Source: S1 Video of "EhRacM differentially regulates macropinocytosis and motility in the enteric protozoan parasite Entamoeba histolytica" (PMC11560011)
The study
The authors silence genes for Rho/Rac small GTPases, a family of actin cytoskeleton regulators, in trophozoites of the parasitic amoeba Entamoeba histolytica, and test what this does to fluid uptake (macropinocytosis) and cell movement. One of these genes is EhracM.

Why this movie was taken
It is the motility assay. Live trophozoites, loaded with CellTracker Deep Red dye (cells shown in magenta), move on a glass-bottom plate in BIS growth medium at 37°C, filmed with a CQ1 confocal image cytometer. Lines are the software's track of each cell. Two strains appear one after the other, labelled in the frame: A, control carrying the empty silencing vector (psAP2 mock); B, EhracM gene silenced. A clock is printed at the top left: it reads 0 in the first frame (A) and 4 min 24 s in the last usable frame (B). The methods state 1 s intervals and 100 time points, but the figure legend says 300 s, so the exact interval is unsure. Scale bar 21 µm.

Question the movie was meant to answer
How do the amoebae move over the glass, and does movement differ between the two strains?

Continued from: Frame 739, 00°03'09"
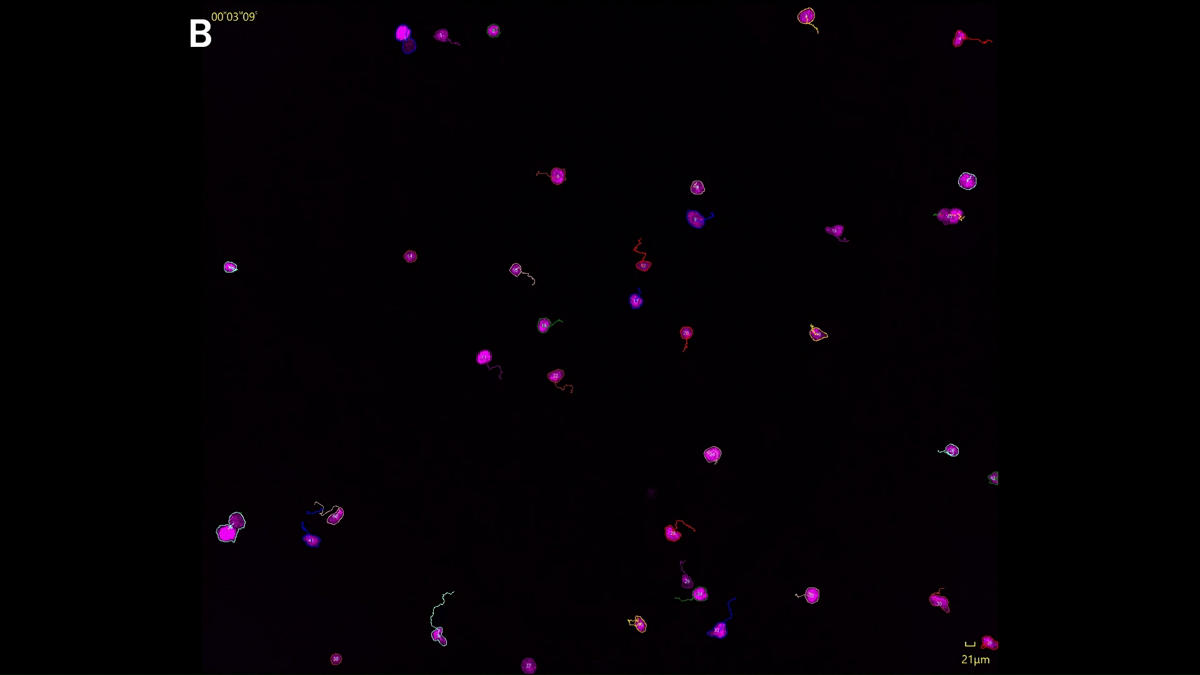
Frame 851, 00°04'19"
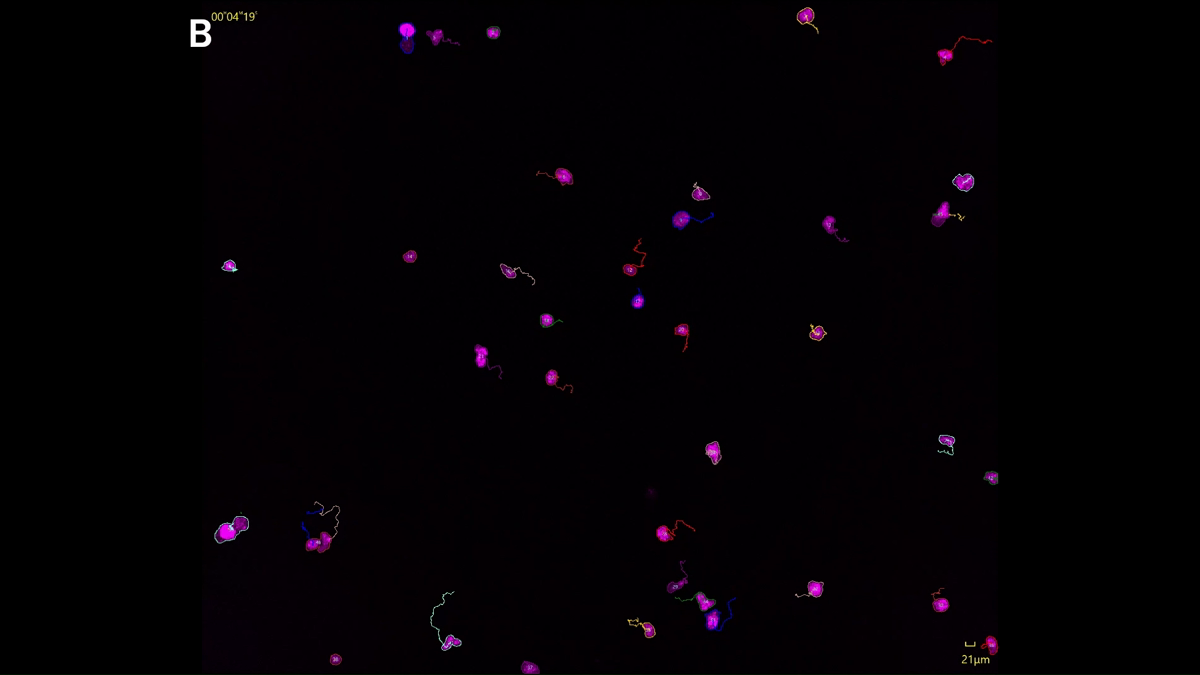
The EhracM-silenced amoebae still switch between sustained crawling and reshaping in place, so losing normal EhracM expression has not removed either behaviour. The cell near the upper right corner followed a curve for nearly 50 µm in 70 s (about 0.7 µm/s). The runner near the lower edge kept redirecting its lobes and slowed to about 30 µm, and the long-tracked cell right of 29 doubled back about 25 µm. Cells 21 and 22 largely stalled, at about 10 µm or less.

Large cell 24, farther above 29, rounded, widened and elongated in different directions, yet shifted only a few micrometres. New fronts probably keep replacing one another before adhesion and rear retraction convert them into travel. A smaller cell near the right edge threw out a long lobe, bent and advanced about 23 µm, so changing fronts need not prevent travel.

The two bodies from dumbbell 25 met again toward the lower left: one looped round, moving about 55 µm, and came up against the other, with no visible engulfment. Both strains share this repertoire, but turns are sharper here: among cells that kept moving, roughly one heading change in eight over 20 s exceeded a right angle, against almost none in the control.

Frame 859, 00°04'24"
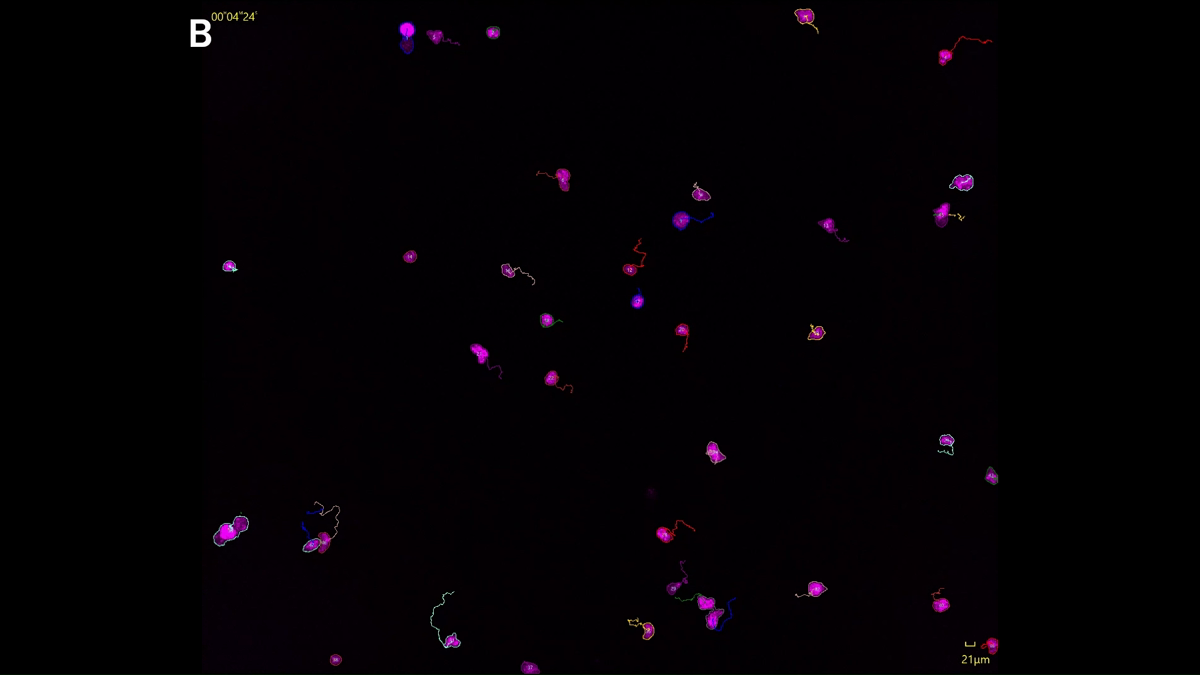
EhracM-silenced trophozoites can still remodel their cortex within seconds, faster than the whole cell travels. The cell up and left of cell 12, which had crawled a short path sideways, pushed out a rounded lobe roughly at right angles to that path. The lobe's edge advanced about 13 µm between two successive time points, less than 3 s by the clock, so at roughly 5 µm/s or more, several times the fastest crawling measured here, while the body barely moved and the lobe then held its length. That speed and shape suggest pressure-driven blebbing, with actin probably reinforcing the lobe later, but a dye filling the cytoplasm cannot show this. Control cell 2 shot out a lobe just as fast, so such speed is not special to silencing.

Cell 21, nearly stalled before, swung its leading lobe farther along its general heading and shifted only about 5 µm, while the runner near the lower edge drew in a side lobe and became more compact, with one short new knob. Two amoebae beside cell 29 pressed together and lost their separate outlines, most simply contact.

Five seconds cannot show a speed difference. Normal EhracM expression is not essential for protrusion or crawling; over the whole sequence its loss goes with less straight paths, not shorter ones.

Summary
Entamoeba histolytica trophozoites crawl singly by pushing out a front, gripping the glass and drawing in the rear. From other work, cortical pressure, actin and myosin II drive this cycle; cytoplasmic CellTracker shows shape and position, not those molecules.

Control cells set off in different directions by 01'07", though about half moved under 10 µm by then, and crawled in bouts. Cell 29 slowed by 02'16", sped up by 03'25" and slowed again by 04'24". Many steered in smooth curves. Cells 2 and 25 budded a narrow lobe, poured their contents into it and drew in the old body. Rounding was often a reversible pause.

EhracM-silenced cells formed lobes and crawled at a similar pace throughout. By 03'09" the fastest reached about 0.7–0.8 µm/s, matching the fastest controls, while others, such as cell 24, reshaped near their starting points. Their headings swung more sharply than the controls'. Cells in contact showed no visible fusion or engulfment in either strain.

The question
Both strains crawl in bouts without a shared heading, so normal EhracM expression is not essential for motility. The difference in this movie is persistence. Following 39 control and 34 silenced cells over 04'24", with positions every 10 s, path speed was at least as high after silencing (median 0.34 against 0.27 µm/s) and net distance similar (45 against 50 µm, ranges overlapping). Net distance divided by path length fell from 0.78 to 0.49. The gap remained with positions every 40 s (0.90 against 0.67) and, at 20 s, between cells of matched size (0.85 against 0.50), so wobble of larger, lobed cells does not explain it all. Turns beyond a right angle between 20 s steps made up about 1% of control and 20% of silenced turns.

So silenced cells crawl as fast but less straight. EhracM probably helps one front stay dominant; the movie cannot show the mechanism. In other work, silencing EhGEFM, which activates EhRacM, likewise lowered directional persistence without changing average speed (PMC13327543). One field per strain and an unsure frame interval limit the conclusion; absolute speeds depend on the clock, but the straightness ratio does not.

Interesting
1. Protrusion and travel separate. Silenced cells advanced some part of their edge by more than 10 µm within 5 s in about 10% of cell-intervals, against 2% in controls, yet gained no net distance. Lobes reach about 5 µm/s in both strains, so silencing may change how often and where they form. I am confident of the difference in this field, not of its cause; larger cells may contribute. Image F-actin, membrane and adhesion together, with and without myosin inhibition.

2. Silenced cells look larger throughout (median about 32 against 27 µm across) and lack the smallest cells. Greater volume, altered spreading, cytokinesis, brighter dye or culture state could explain this; confidence in the cause is low. Measure volume in z-stacks, count nuclei, and compare independent cultures and rescued cells.

3. Some neighbours stay together for minutes in both strains: silenced cell 26 and its large neighbour from about 10 s, a silenced pair at the upper left throughout, and control cell 16 with a small cell at its rear from about 01'35". The two bodies of silenced dumbbell 25 parted by 01'09" and met again by 04'19". Adhesion, chance or late division could explain this, and no strain difference is evident. Label membranes and nuclei, mix differently dyed cells, and time contacts across many fields.

